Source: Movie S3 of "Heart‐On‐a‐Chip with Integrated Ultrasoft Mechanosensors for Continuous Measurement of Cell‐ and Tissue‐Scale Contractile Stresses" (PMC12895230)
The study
The authors seed heart muscle cells from 2-day-old Sprague-Dawley rats, in a fibrin/Geltrex gel, into silicone (PDMS) chambers with pairs of flexible pillars. The tissue forms as a strip held between two pillars. They vary the fibrinogen concentration (2.5, 5 or 10 mg/mL, called F2.5, F5 and F10) and test how the tissues behave mechanically.

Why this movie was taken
It is one of three matching recordings, one per gel, used to assess contractility from pillar displacement. This one is an F5 tissue (5 mg/mL fibrinogen, 20% Geltrex) on day 7 of culture, without drug or electrical pacing. It is a single-panel bright-field view taken on the chip with an inverted microscope and 5x objective; there is no fluorescent marker. The printed scale bar is 250 µm. No clock is printed and the frame interval is not stated; many of the 151 frames are repeats (about 50 distinct). Structures are not labelled in the frames.

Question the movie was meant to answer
Do the tissue and its anchoring pillar move without stimulation, and if so, how far, how often and how regularly?

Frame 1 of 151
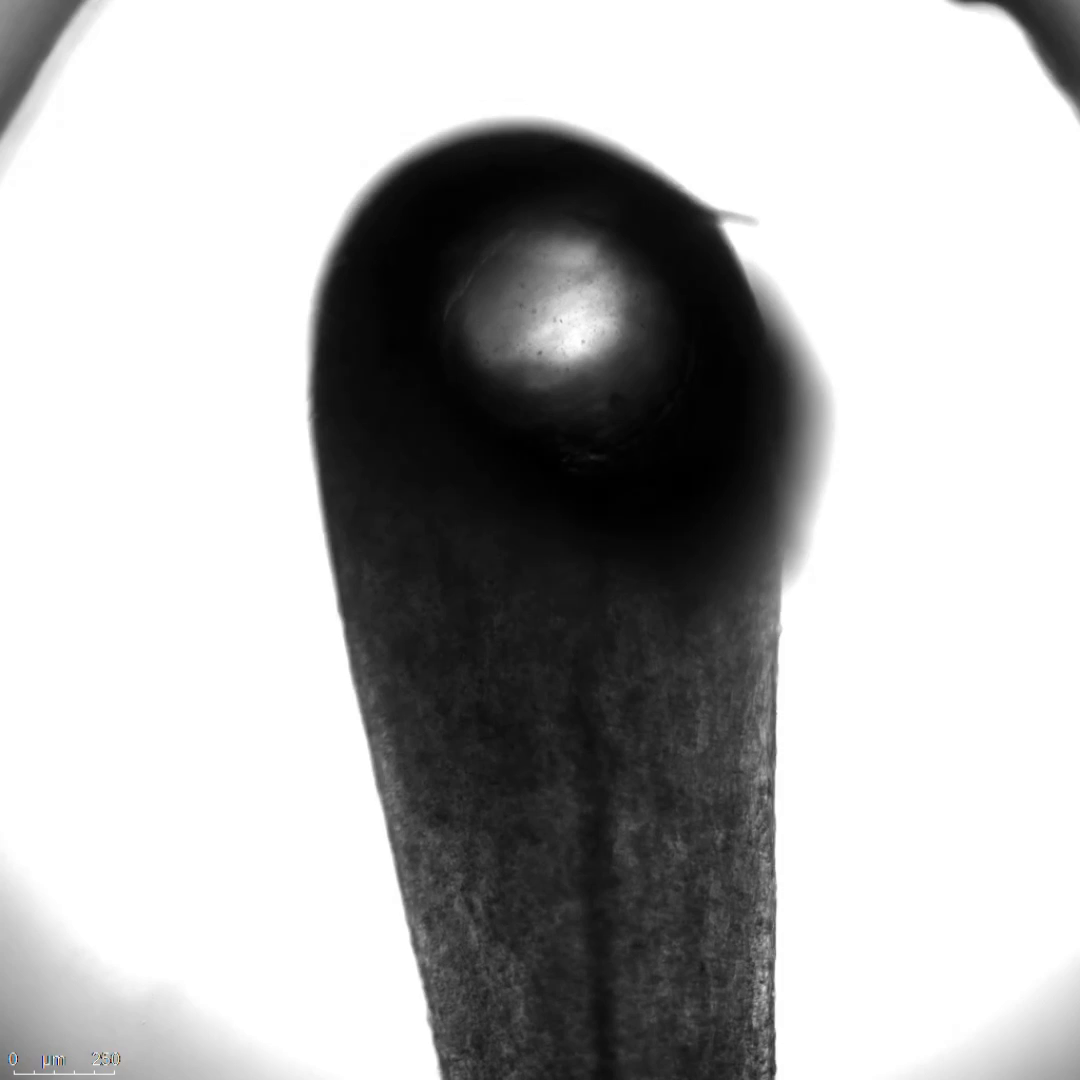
This is one end of an engineered strip of neonatal rat heart muscle, wrapped around a flexible silicone pillar that serves as both anchor and force gauge. Light passing through the pillar probably makes the bright disc within the tissue's rounded head, where the surrounding tissue is thick enough to block nearly all transmitted light. Over seven days the cells have evidently pulled the fibrin/Geltrex gel into a dense band: its free edges are smooth and taut, and it narrows from about 1.1 mm near the pillar to roughly 0.8 mm away from it. Faint lengthwise texture fits cells and fibrin aligning along the line of tension, although single cells and sarcomeres cannot be resolved.

In such tissues, spontaneously firing myocytes depolarise their neighbours through gap junctions; calcium entry then releases stored calcium, and myosin shortens the sarcomeres. Fibroblasts, usually present in these cultures, add steady tension. A coordinated twitch should therefore draw the pillar toward the strip, and the pillar's elasticity should help restore it during relaxation.

With no pacing or drug, the movie tests whether the tissue generates its own rhythm and how far it moves the pillar. The strip is under resting tension now, but one frame cannot show whether it is contracting or relaxed.

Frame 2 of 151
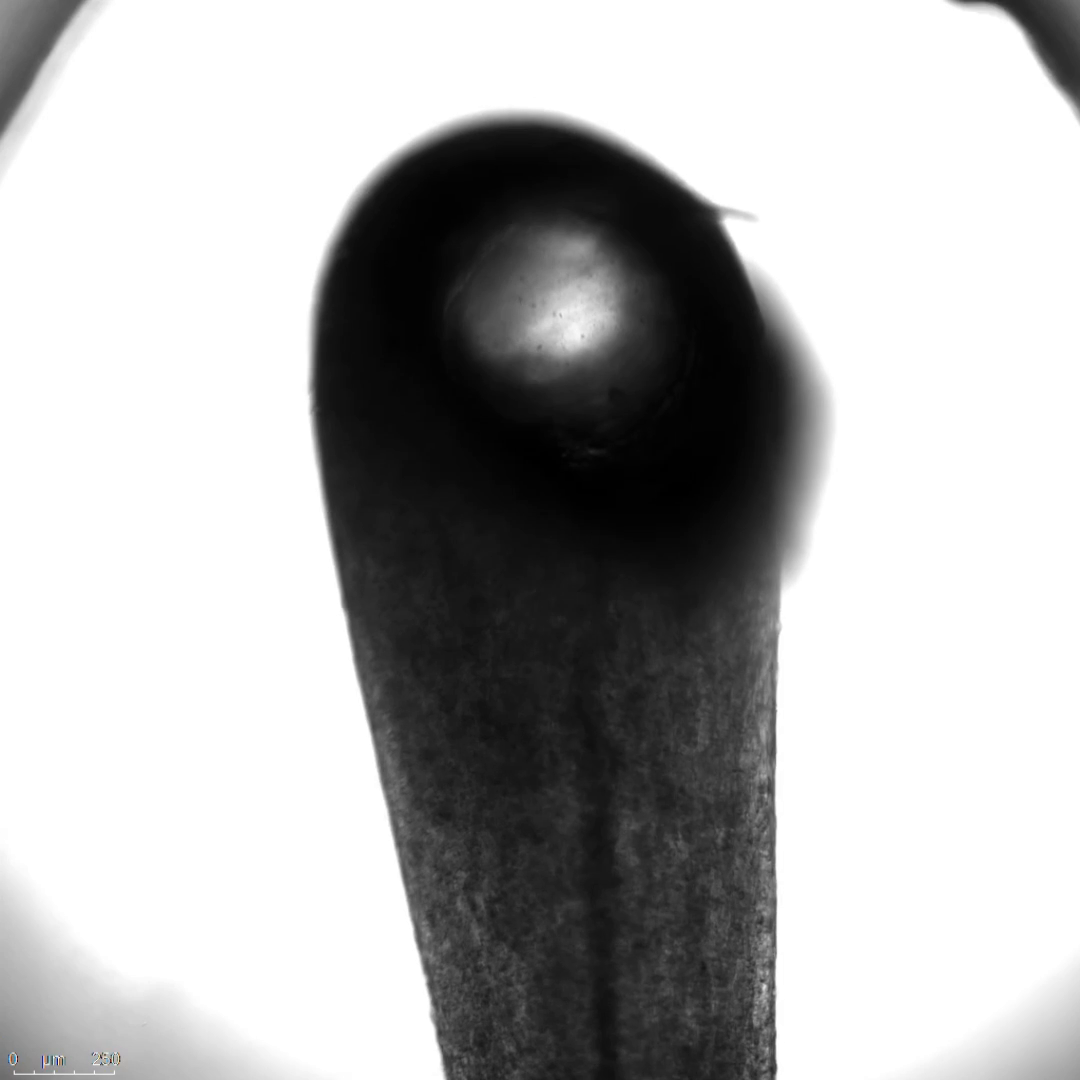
The strip is probably relaxing, letting the bent pillar spring back. The tissue head and the pillar's bright disc move together roughly 15–18 µm away from the strip, while the chamber wall stays put, so the tissue is moving rather than the stage. The sloping flank moves inward by about 12–14 µm and the straighter edge hardly moves. Texture inside the lower strip shifts about 5–10 µm the same way, and the band narrows by about 10 µm. The strip is therefore swinging sideways as well as thinning while it lengthens; sliding of the tapered band could explain only about 1 µm of the flank's movement.

Underneath, myocytes presumably pump calcium back into the sarcoplasmic reticulum (SERCA) and out of the cell (sodium–calcium exchanger). Thin filaments switch off, cross-bridges detach, and the stretched pillar and matrix re-lengthen the sarcomeres. Active contraction here would be expected to pull the head the opposite way.

Frame 1 was therefore probably partly contracted. A single step shows unpaced movement, but neither its full amplitude nor a rhythm.

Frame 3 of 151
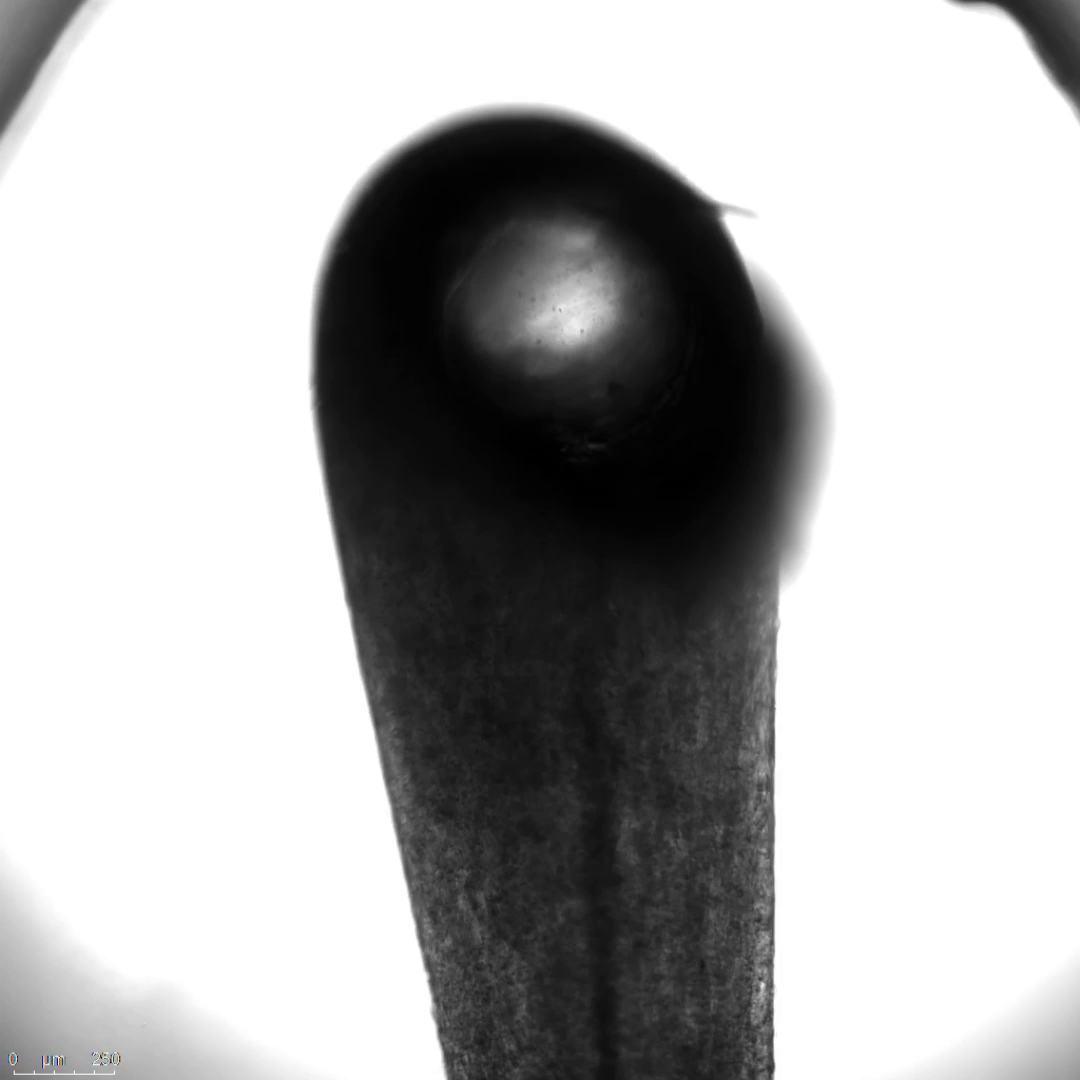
The strip is still relaxing and the pillar is still recoiling: the pillar's disc and the tissue head move about another 15 µm away from the strip, in the same direction as before and by a similar amount. Relaxation therefore shows no clear slowing yet, and the pillar has probably not reached its resting position.

The straighter edge now moves inward by several micrometres, and the sloping flank moves in too, so the band narrows by about another 10 µm. Lengthwise sliding of a tapered band cannot easily explain a shift at the nearly straight edge, so the strip probably is thinning as it is stretched, as expected for a wet, nearly incompressible tissue. As cross-bridges let go, stored elastic energy in the pillar would re-lengthen the myocytes and their matrix.

The head's tip travels further than the shoulder spike, about 16 µm against 9 µm, suggesting a slight turn, perhaps because tension or stiffness is uneven across the strip. No new contraction has started, so beat rate and regularity remain unknown.

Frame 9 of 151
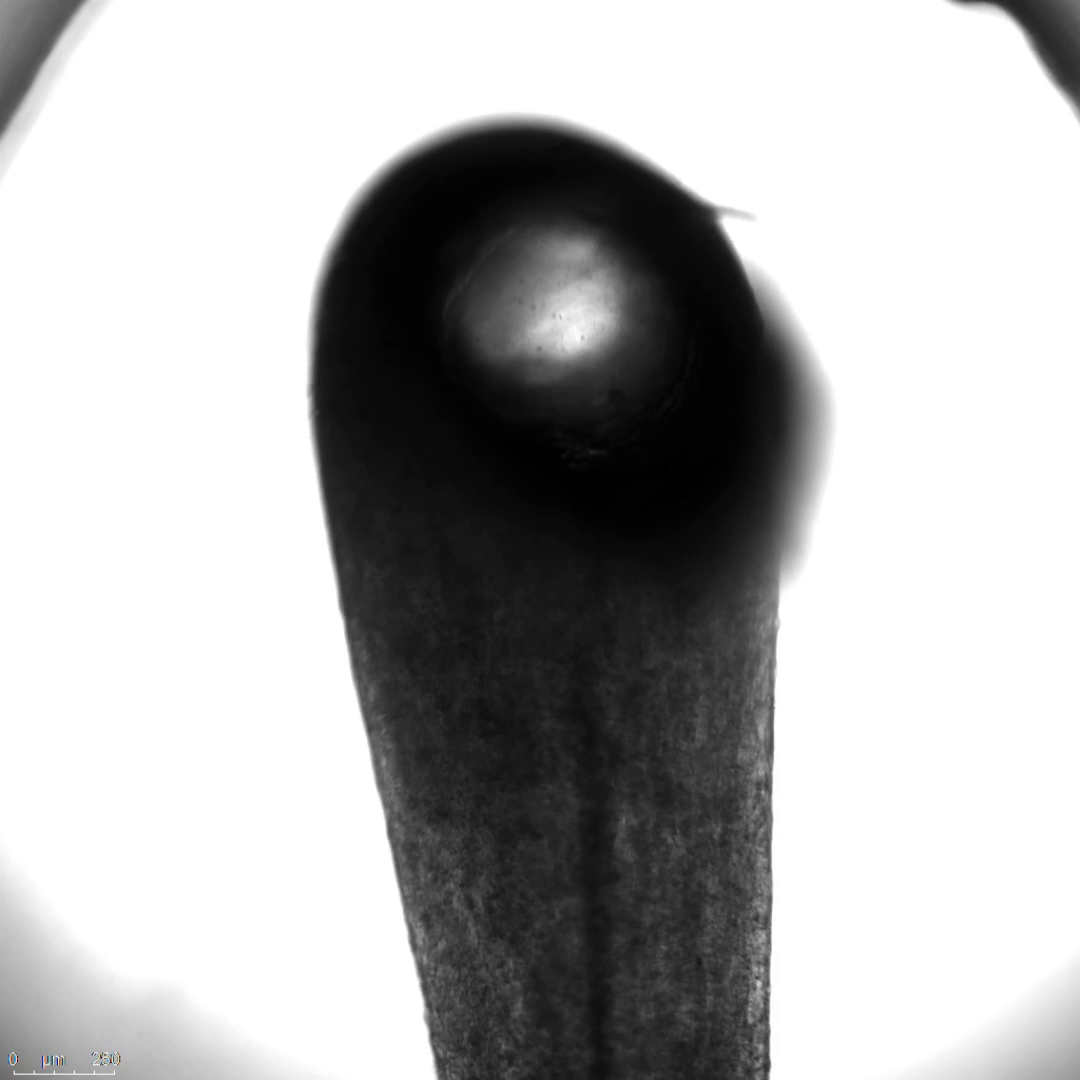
The strip has finished relaxing and begun a new unpaced contraction. The head recoils slightly beyond its frame 3 position, by up to about 10 µm, and nearly pauses around frames 4–7. It then reverses at about frames 7–8. By frame 9 the head's tip is roughly 26 µm and the pillar's disc about 19 µm closer to the strip than in frame 3, near their starting position. This reversal supports reading the first movement as relaxation, which did slow before it ended.

Pacemaker-like myocytes have probably fired and recruited their neighbours, so calcium release restarts cross-bridge cycling and the strip bends the pillar again. The movement is not simultaneous along the strip. By frame 8 the lower strip has made roughly half of its swing toward the sloping flank, yet it has not begun to slide away from the head, although the pillar is already being pulled. The stretch nearest the pillar therefore seems to shorten first, through staggered activation, a later pull from the unseen end, or viscous drag. The strip also widens by about 20 µm, as expected when sarcomeres shorten at nearly constant volume. The peak, amplitude and regularity of the beat remain unknown.

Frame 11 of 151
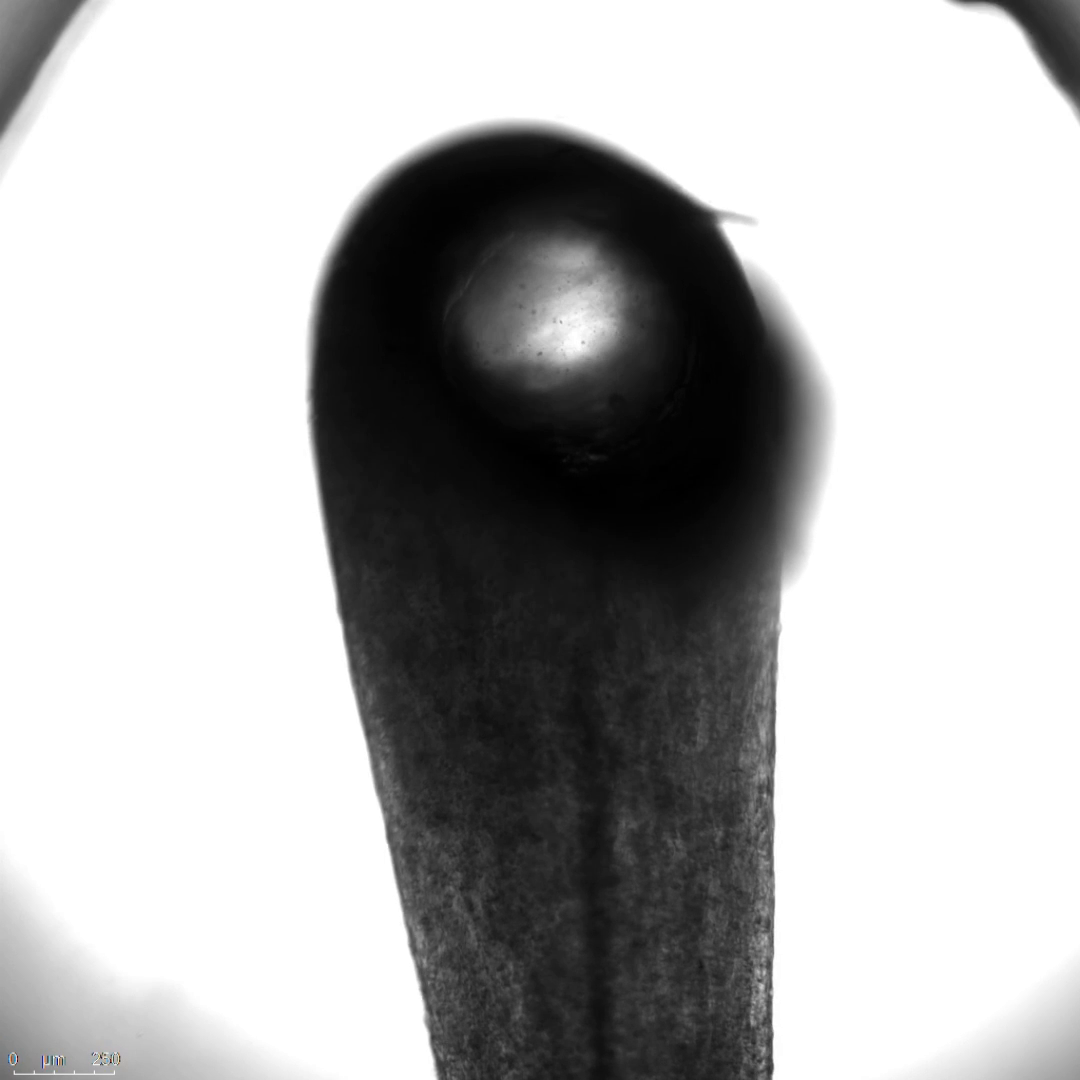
The strip is still contracting and bending the pillar further. The pillar's disc, the fragments beneath it and the head's tip all move about 13–14 µm closer to the strip, while the chamber wall stays still. They now lie beyond their frame 1 position, supporting the view that frame 1 caught a partly relaxed phase. From its rest position the pillar has travelled roughly 40 µm and the head's tip about 50 µm. Frame 10 repeats frame 9, so this is one real step; it is smaller than the tip's roughly 20 µm step into frame 9, so shortening is slowing as cross-bridge force approaches the load of the bent pillar.

Both free edges bow outward by about 3–6 µm. Sliding of the taper would barely shift the straighter edge, so the strip is probably widening as its sarcomeres shorten at nearly constant volume.

The blurred bulge beside the head hardly moves. It may lie nearer the pillar's fixed base, where a bending post moves least. The peak has not been shown.

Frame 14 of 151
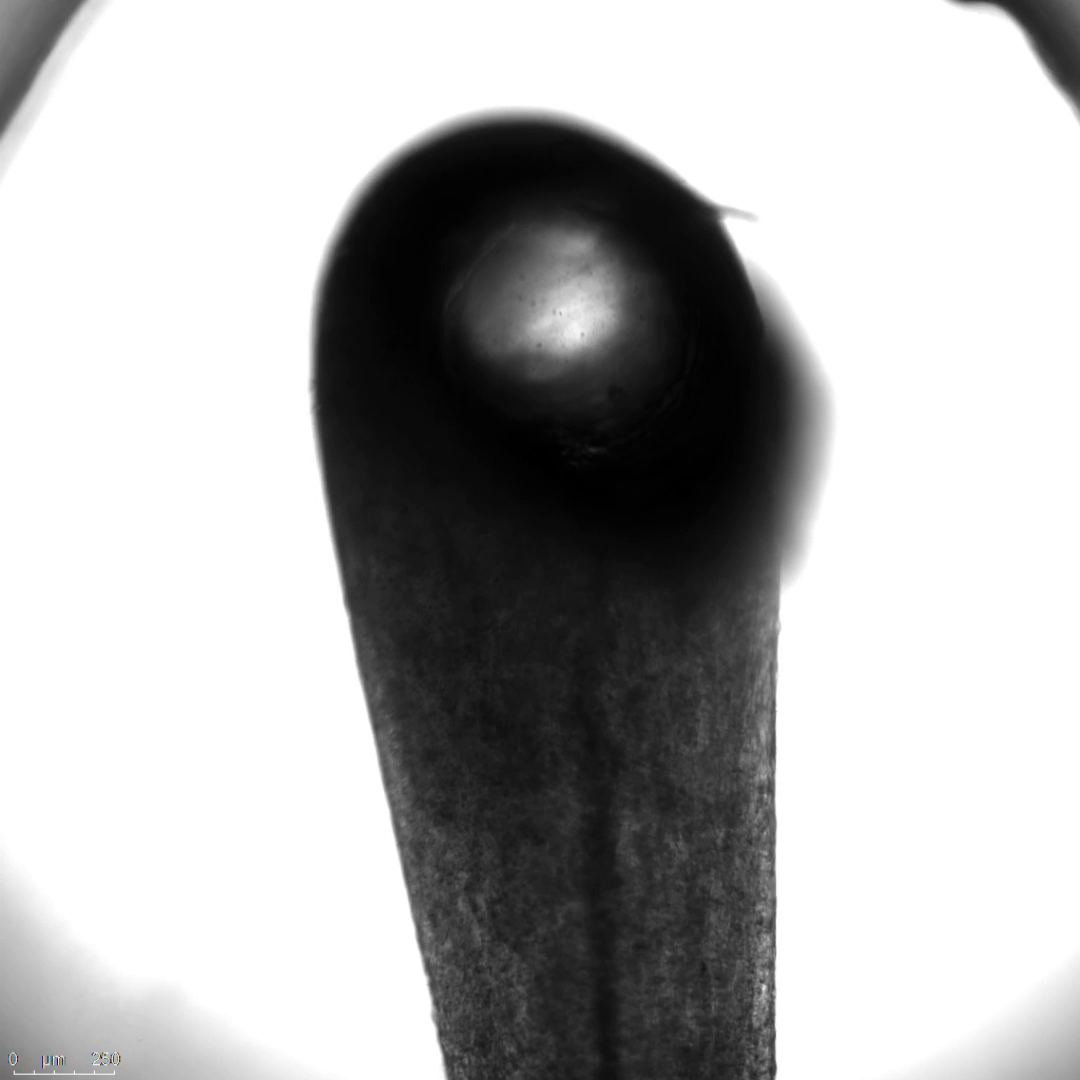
The strip has passed its peak shortening and is relaxing again, so the pillar is recoiling. The head holds near its most contracted position through frames 11–12, then moves away from the strip in frames 13 and 14. From that peak the head's tip has travelled about 31 µm and the pillar's disc roughly 25 µm. The peak lies at about frame 12, giving this beat an excursion of about 51 µm at the tip and 44 µm at the pillar, of which a little more than half is now recovered. Falling cytosolic calcium is presumably releasing the cross-bridges.

The sloping flank moves inward by about 20–25 µm, the straighter edge barely moves and the dark midline shifts toward it, so the strip is swinging sideways as well as thinning. The swing is ahead of the recoil: by frame 13 the lower strip has made roughly 40% of its return swing, but the pillar only about a fifth of its recoil. The lower strip is also late in sliding back toward the head, just as it was late in sliding away at onset. Tension near this pillar may thus fall before tension further along the strip, although an oblique pull or viscous lag could look the same. The shoulder spike moves less than the tip, again fitting a slight turn.

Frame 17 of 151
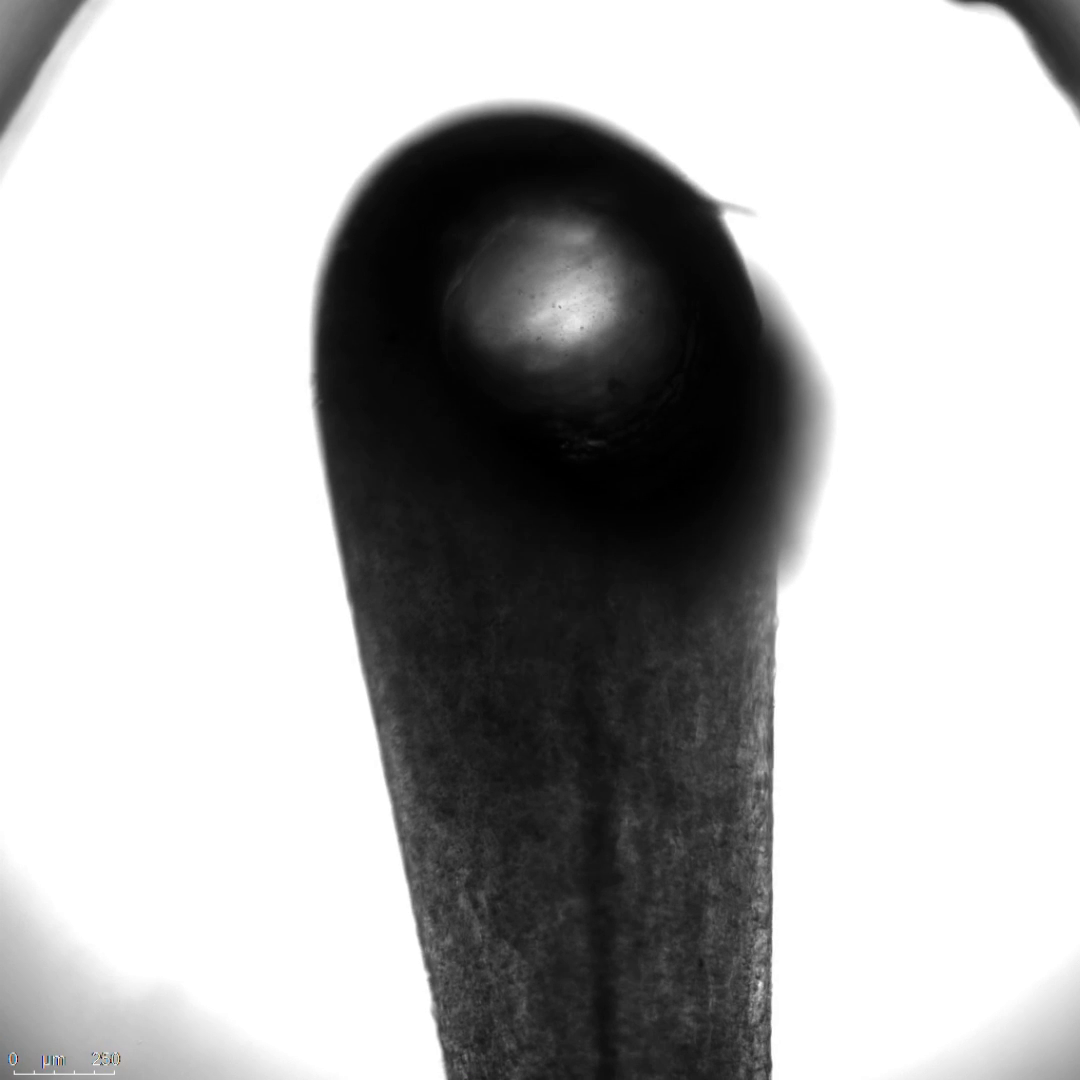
The strip is in late relaxation, and the pillar has recovered nearly all of this beat's excursion. The head's tip moves another 19 µm or so away from the strip and specks on the pillar about 18 µm. Frame 15 repeats frame 14, so this is two real steps: about 13 µm by frame 16, then only 5–6 µm by frame 17. Recoil is therefore slowing, which fits a shrinking elastic restoring force as the pillar straightens, together with fewer attached cross-bridges.

The straighter edge now moves inward by about 5–10 µm while the sloping flank hardly shifts lower down and the midline stays almost still. The strip is therefore no longer mainly swinging, and it thins by about 14 µm as it re-lengthens. The first relaxation followed a similar order, with the sloping flank moving before the straighter edge. The two sides may relax slightly out of step, or an uneven load may turn the head. No new beat has begun, so the interval between beats is still unknown.

